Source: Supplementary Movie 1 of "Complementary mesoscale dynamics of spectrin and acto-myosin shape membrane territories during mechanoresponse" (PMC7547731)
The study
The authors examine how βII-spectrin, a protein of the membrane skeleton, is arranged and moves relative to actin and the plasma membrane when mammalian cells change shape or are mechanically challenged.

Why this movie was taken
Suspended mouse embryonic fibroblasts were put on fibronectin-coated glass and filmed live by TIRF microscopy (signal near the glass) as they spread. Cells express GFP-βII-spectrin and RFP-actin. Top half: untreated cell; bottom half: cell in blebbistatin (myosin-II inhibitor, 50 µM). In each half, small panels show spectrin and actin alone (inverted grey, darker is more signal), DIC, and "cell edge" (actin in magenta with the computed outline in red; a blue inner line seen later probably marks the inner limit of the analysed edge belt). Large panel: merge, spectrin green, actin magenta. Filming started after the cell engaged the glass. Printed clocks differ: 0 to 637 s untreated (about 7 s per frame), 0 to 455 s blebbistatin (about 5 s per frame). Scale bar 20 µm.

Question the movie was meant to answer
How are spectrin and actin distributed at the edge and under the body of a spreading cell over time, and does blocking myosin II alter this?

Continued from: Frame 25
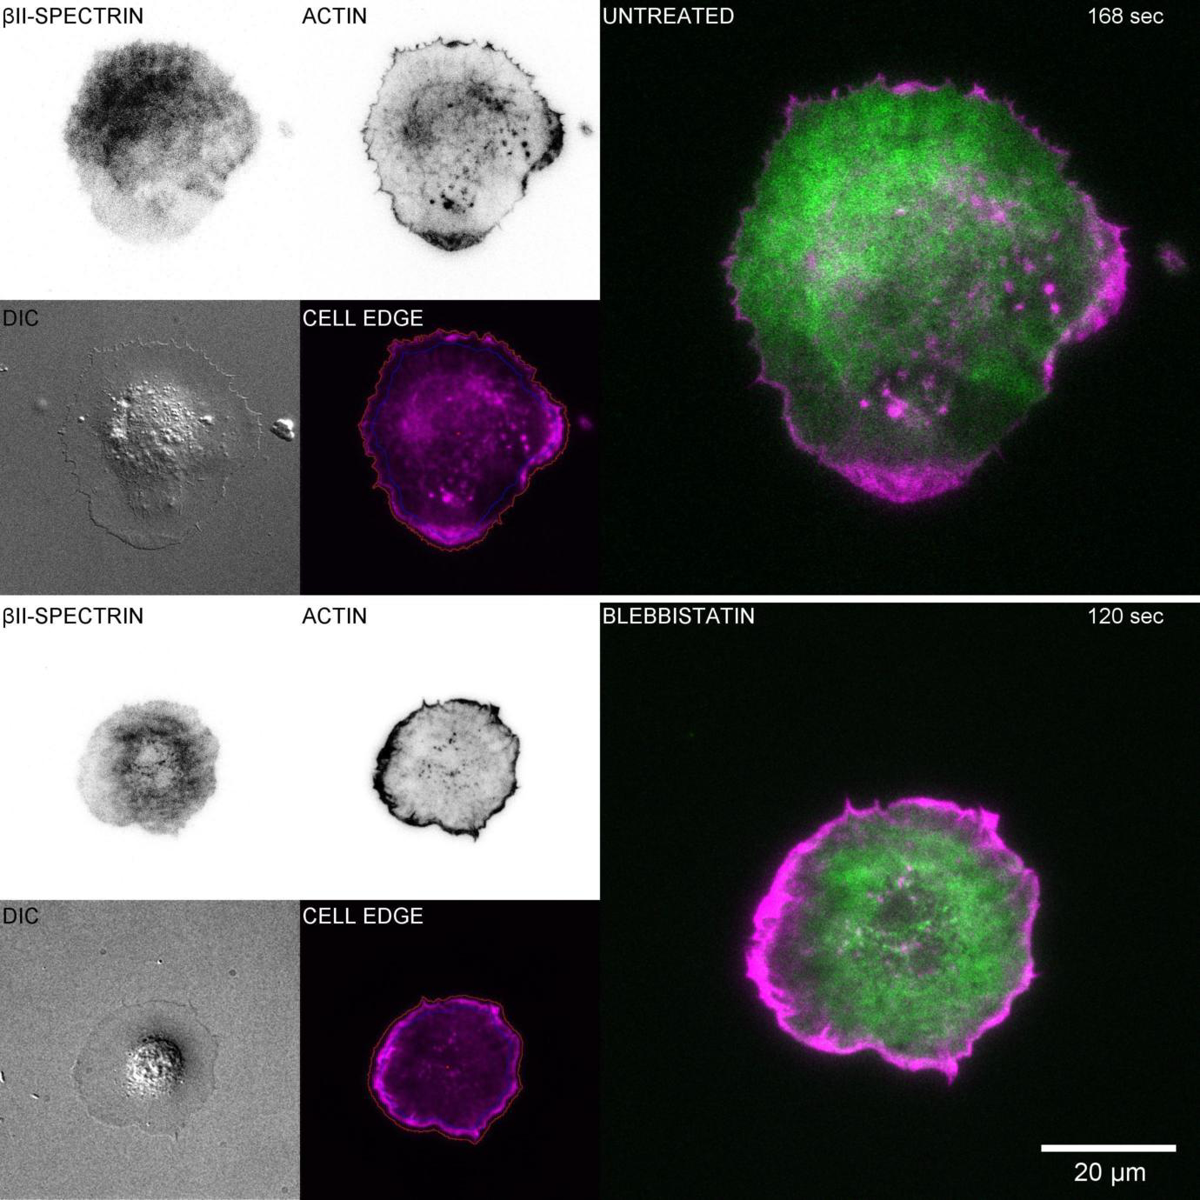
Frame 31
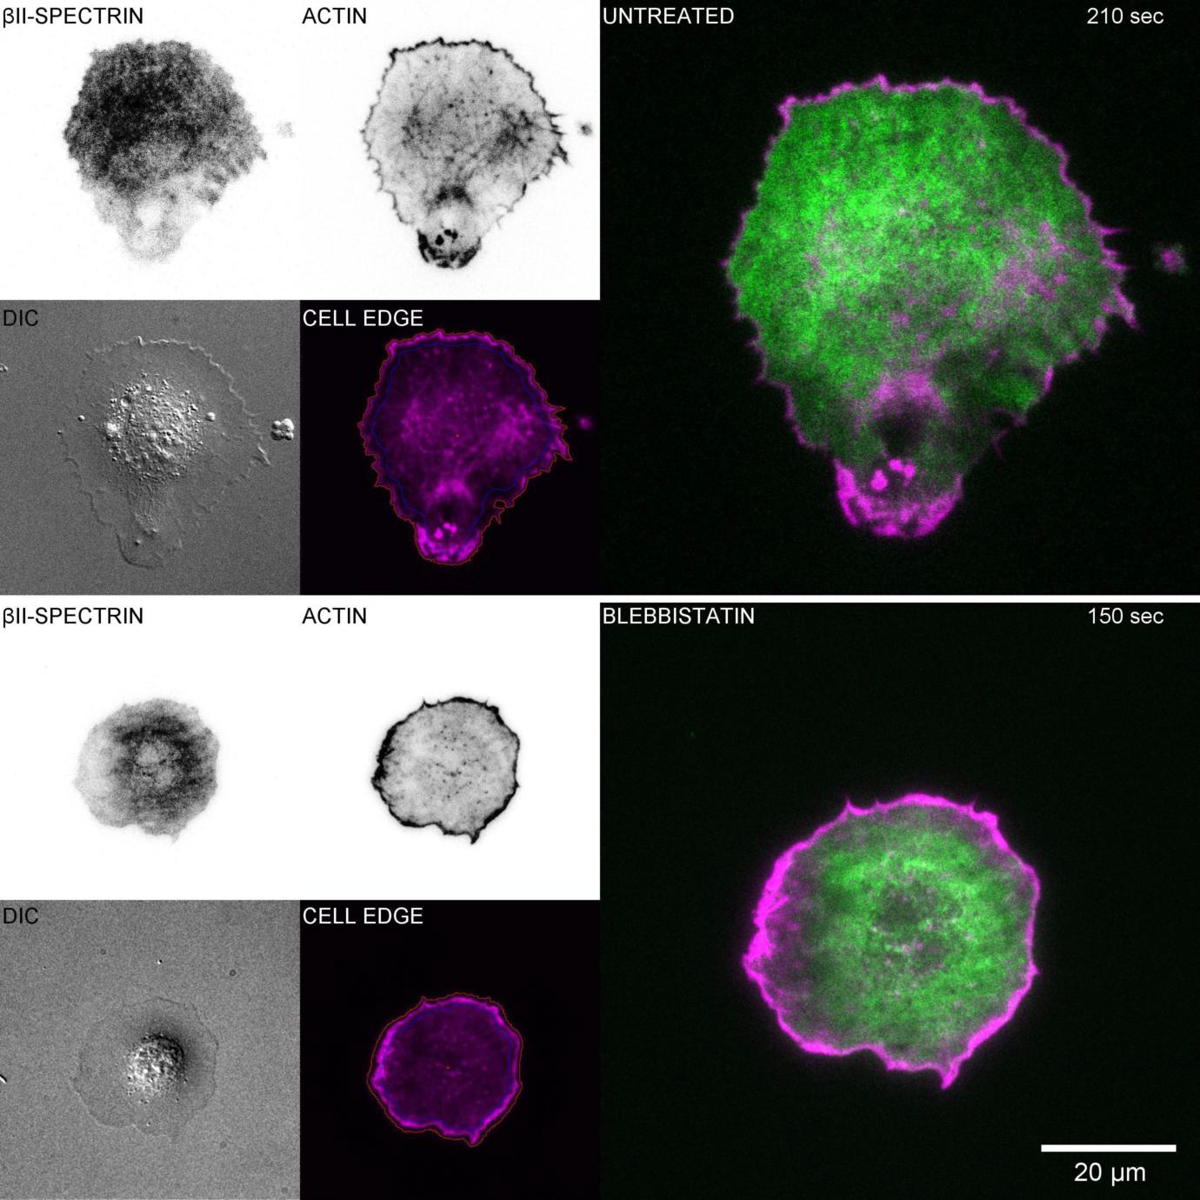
The untreated fibroblast loses one of its two protrusions and concentrates on the other. The flank lamellipodium thins to a spiky rim within about 15 to 20 s and its puncta disappear, while diffuse actin gathers further in and βII-spectrin extends closer to the edge, again as protrusion stops. Between 168 and 175 s the whole picture steps more than usual, with finer spectrin grain and altered DIC, so a refocus or brief pause probably exaggerates the speed there but not the direction. The lower lobe advances another 5 µm while its sides retract, narrowing it from about 27 to 19 µm and leaving thin actin strands, probably retraction fibres. Its actin puncta cluster, then move about 9 µm toward the tip, against the expected retrograde flow. Behind them opens a patch poor in both actin and spectrin, backed by an actin arc. Cytoplasm, which DIC shows inside the lobe, may be carrying them as the rear cortex contracts; the patch could be cleared cortex or membrane lifted off the glass. Under the body spectrin brightens by another quarter while actin does not, which favours recruitment or condensation of spectrin over simple settling.

The blebbistatin cell holds its outline as its actin belt thins. Spectrin stays sparse behind the formerly broad margin, though it is rising slowly, so filling in can lag after protrusion slows. The cell neither narrows nor retracts, consistent with reduced contractility, though stage remains a confounder.

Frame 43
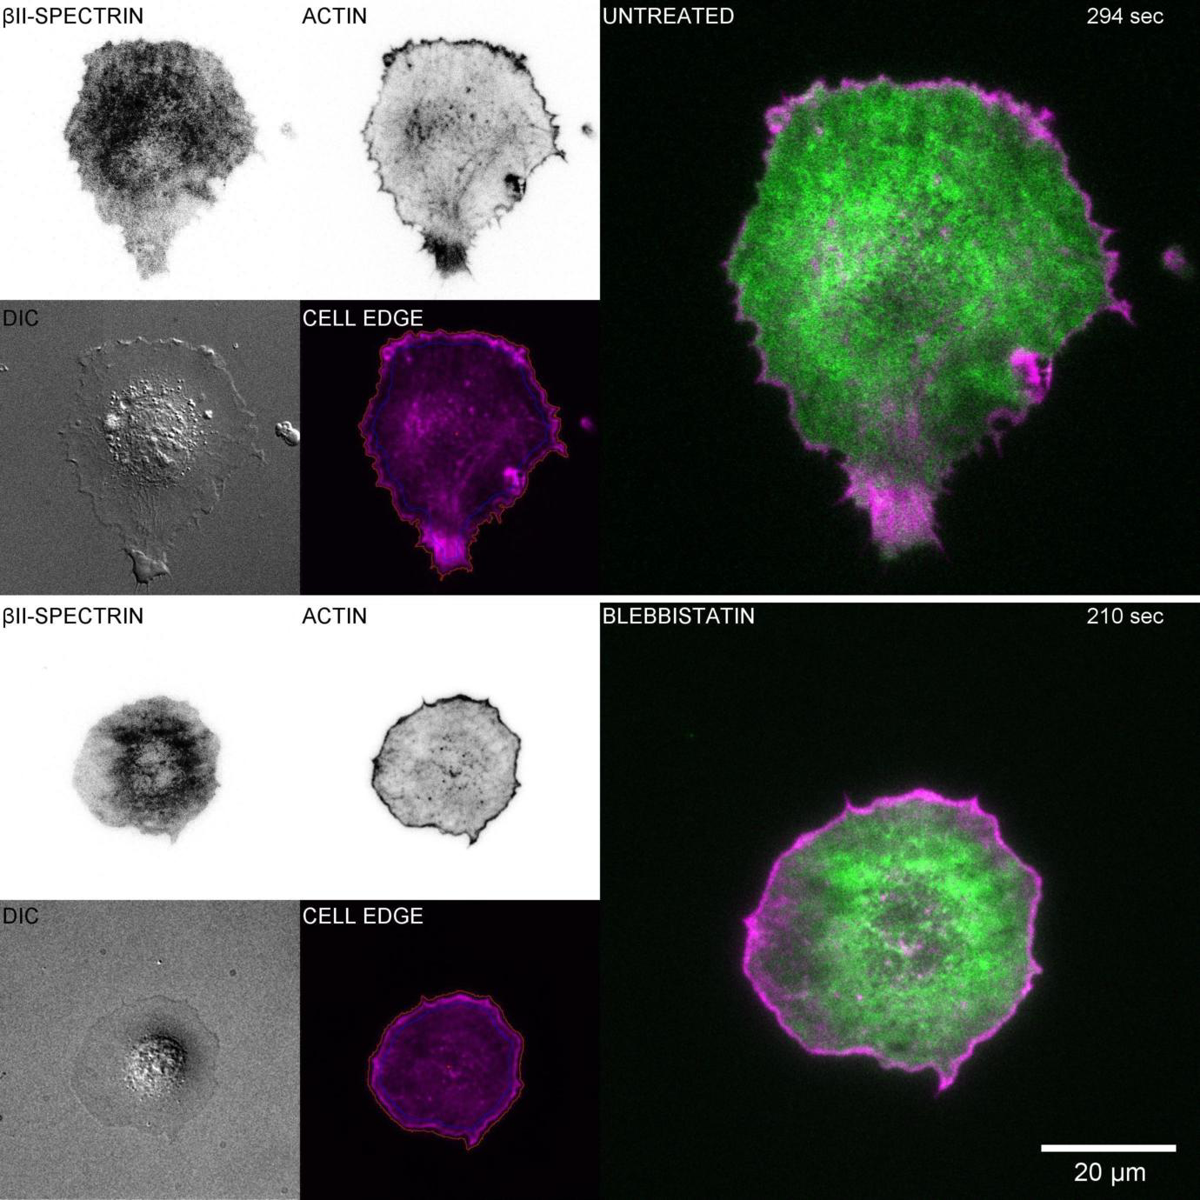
The untreated fibroblast turns its last large protrusion into a retracting tail. The lower lobe first narrows and advances another 7 µm or so by about 252 s, then pulls back about 4 µm, leaving thin strands as its front actin belt disappears. Actin fills the lobe, running lengthwise into the body where DIC shows matching striations, and spectrin now reaches the tip, so its exclusion again ends with protrusion. Myosin probably drives this narrowing and pulling. Under the body, the spectrin rise levels off.

The dark patch behind the puncta regains actin and spectrin by about 238 s, which favours a temporary lift of membrane off the glass. The actin arc there tightens briefly, then disperses; the puncta dwindle and vanish. On the adjoining flank a gap opens inside the margin, and dense actin grows into it after about 266 s, well ahead of spectrin. Small actin-rich protrusions also restart at the upper corners.

The blebbistatin cell keeps its outline while its actin belt thins further, forming no tail or gap. It is not static inside: spectrin rises by about a sixth under the body and a fifth behind the formerly broad margin, while its area grows only about 1%. Spectrin can thus keep accumulating near the glass in the drug after spreading ends. Stage still confounds the comparison.

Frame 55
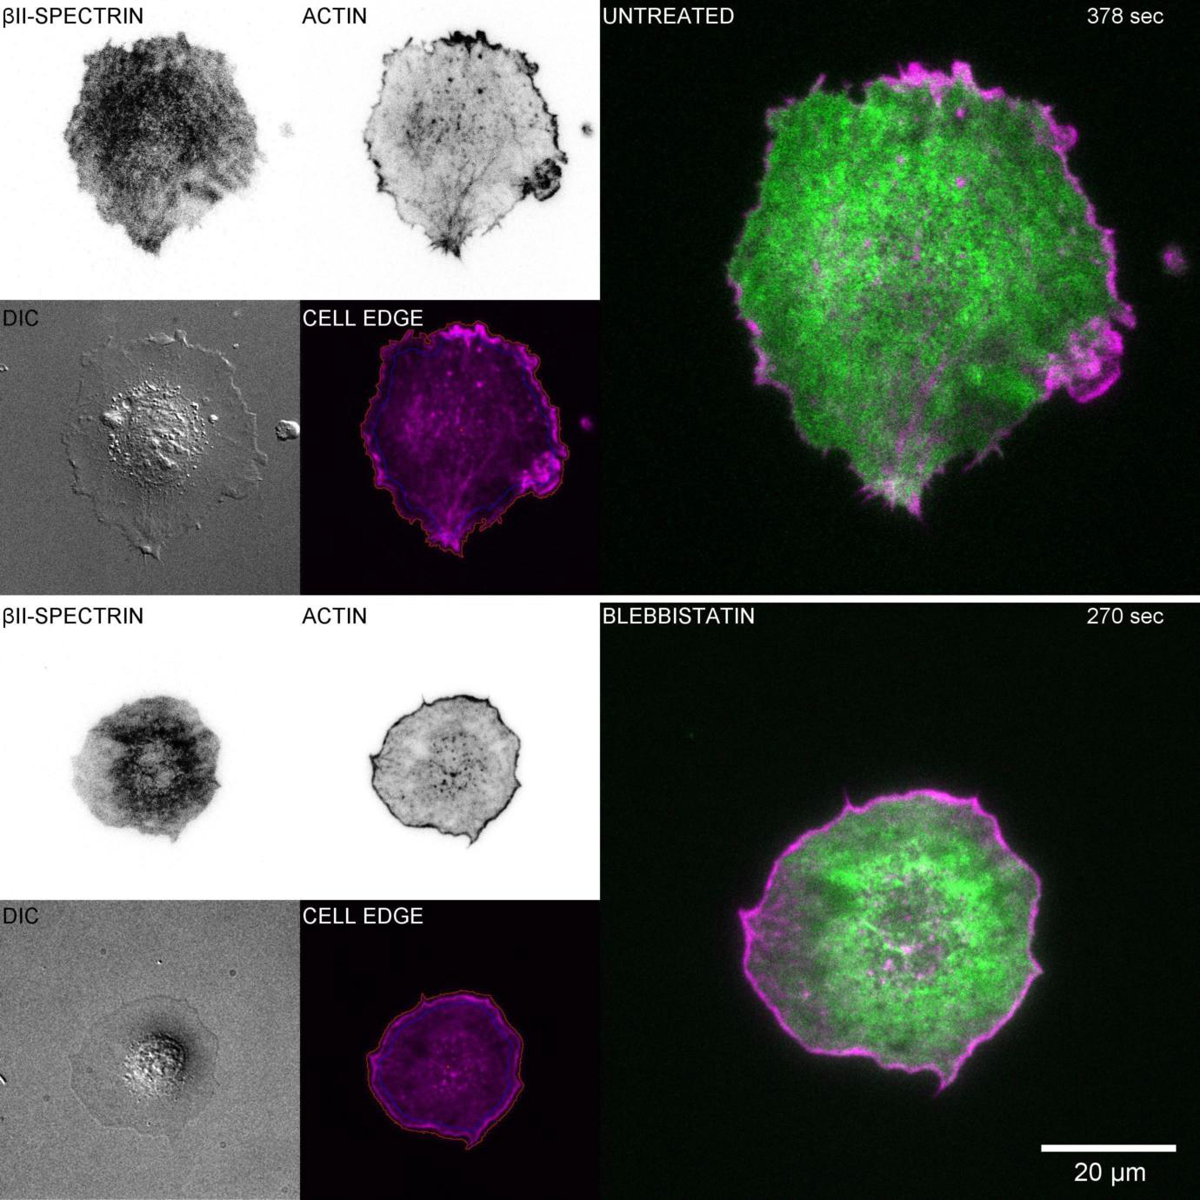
The untreated fibroblast is pulling in its tail while building a new front on the flank and opposite pole. The tail tip retracts about 6 µm, roughly half of it in the first 28 s, and the narrow stalk becomes a short cone. Its broad actin mass resolves into thin strands fanning from the tip into the body, probably tensile bundles loaded by myosin. βII-spectrin becomes concentrated with actin at the tip, consistent with the cortex compacting as its area shrinks.

On the flank, the actin growing into the gap fills it, then from about 336 s bursts some 8 µm beyond the old margin as a folded, ruffle-like lobe nearly devoid of spectrin. A smaller protrusion nearer the tail dwindles to thin strands, while the upper pole gains about 2 to 3 µm.

The blebbistatin cell keeps its outline and its comparatively spectrin-poor margin, into which spectrin continues to creep. Its central actin puncta and a short strand become clearer as both signals rise under the body, so the ventral cortex may be settling closer to the glass. By its clock it has now passed the time when the untreated cell narrowed, which fits a myosin effect. However, another untreated cell filmed for this study kept a rounded outline for 290 s without a tail, so tail formation is not a reliable difference.

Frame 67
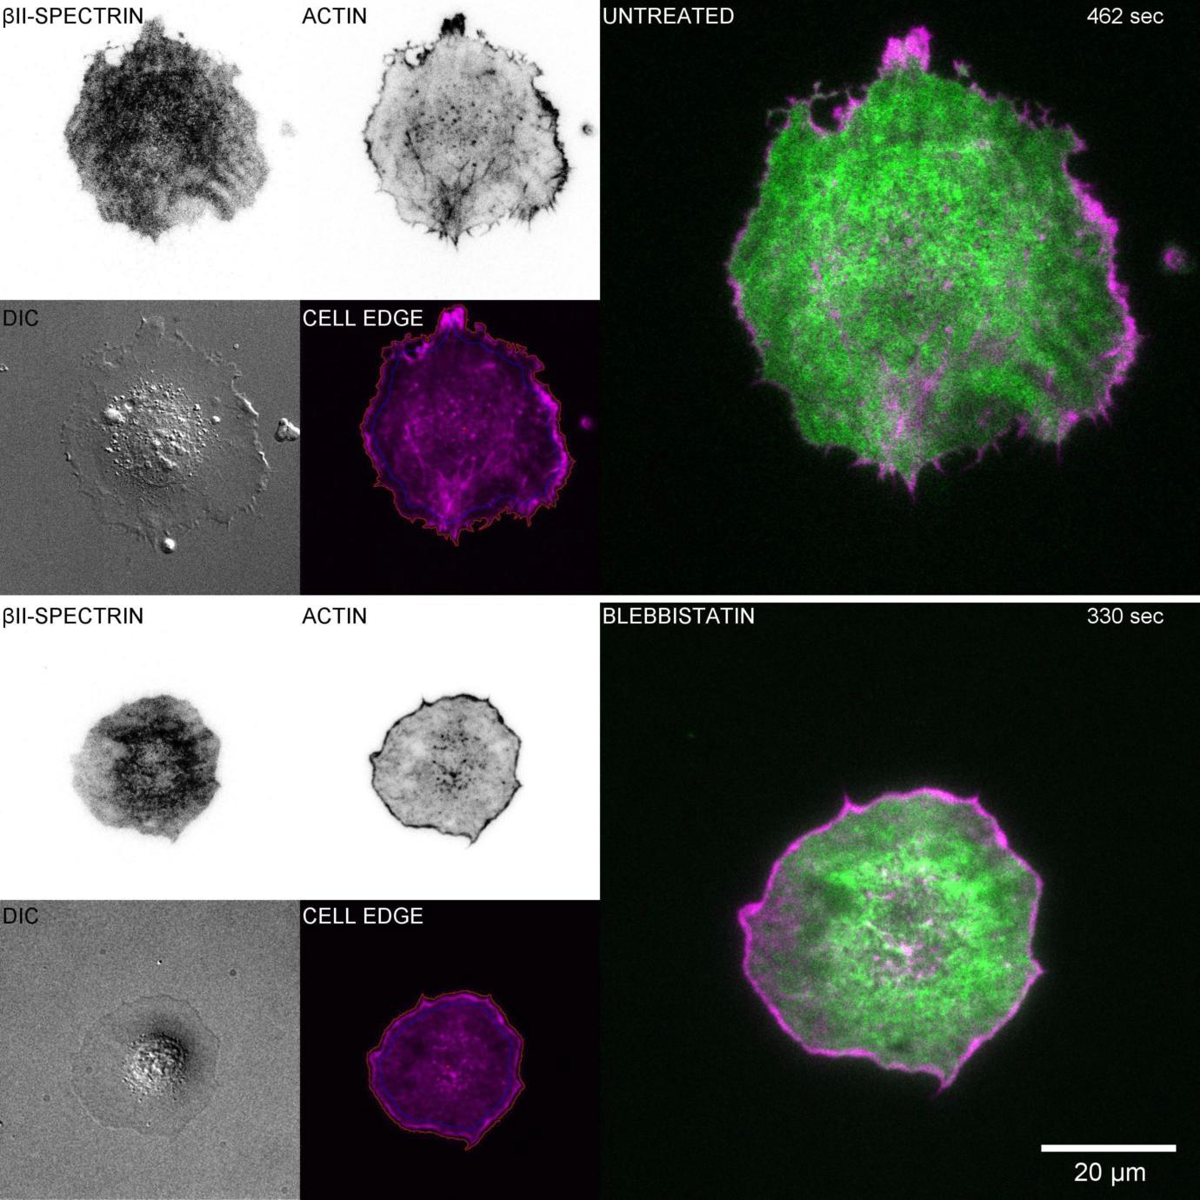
The untreated fibroblast turns its flank ruffle into spread, spectrin-lined cortex while its tail shortens further. The folded lobe opens out within about 40 s, and its dense actin splits into a rim and a knot that shrinks after about 434 s. βII-spectrin then fills the area behind the rim as alternating bands, so actin again leads and spectrin follows. The spectrin-poor stripes carry slightly more actin than the bands, whereas membrane lifted from the glass should lose both signals, so the bands probably reflect cortex of differing composition more than height.

The tail tip retracts about 3 to 4 µm more and the cell rounds up there, while the actin strands behind it regroup into short, forked bundles, probably still under tension. Protrusion now concentrates on the opposite pole, where a narrow, spectrin-poor, actin-dense lobe pushes out about 5 µm. Beside it a gap opens by about 392 s, bordered by thin actin strands, suggesting that the margin pulled back from adhesive anchors or that membrane lifted. Actin begins to grow into it from one side at about 455 s, while spectrin there is still low.

The blebbistatin cell keeps its outline and its comparatively spectrin-poor flank, so it still shows no clear renewed protrusion or retraction.

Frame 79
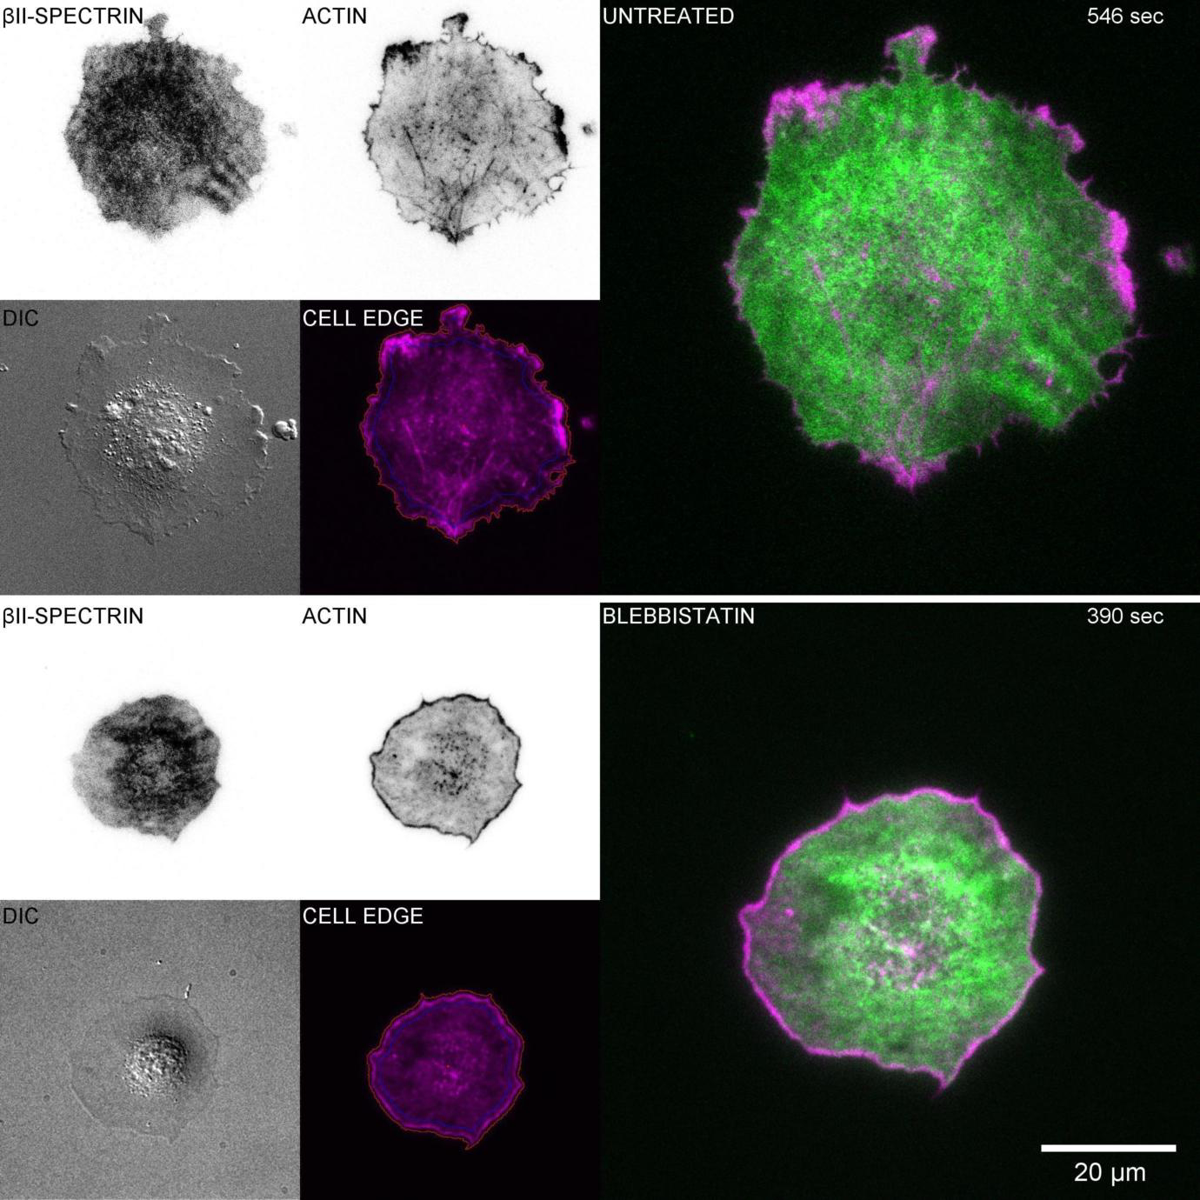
The untreated fibroblast keeps shifting protrusion around its margin. Actin, already entering one side of the gap beside the upper-pole lobe, lines it by about 490 s and fills it by about 532 s as a ruffle-like patch. βII-spectrin follows, reaching half its recovery there about 30 s after actin, so actin again repairs the open margin first. Where the actin remains densest, toward the corner, spectrin is still only about half its level under the body. The pole lobe itself stops advancing; its actin shrinks to a cap on the tip while spectrin enters the narrowing stalk, the usual sequence once protrusion ends.

On the flank, the long actin rim condenses into one thick patch, while the neighbouring margin thins and pulls back slightly, leaving spikes and, from about 518 s, a small loop. Behind it the spectrin bands persist and sharpen. Actin puncta sit in one spectrin-poor stripe, and actin overall is no dimmer in the stripes, so membrane height alone probably does not explain the bands. At the tail, retraction has almost stopped and a small actin fringe appears at the tip, while straight bundles converge there, probably still under tension.

The blebbistatin cell keeps its outline and its comparatively spectrin-poor flank; its central actin puncta become more conspicuous.

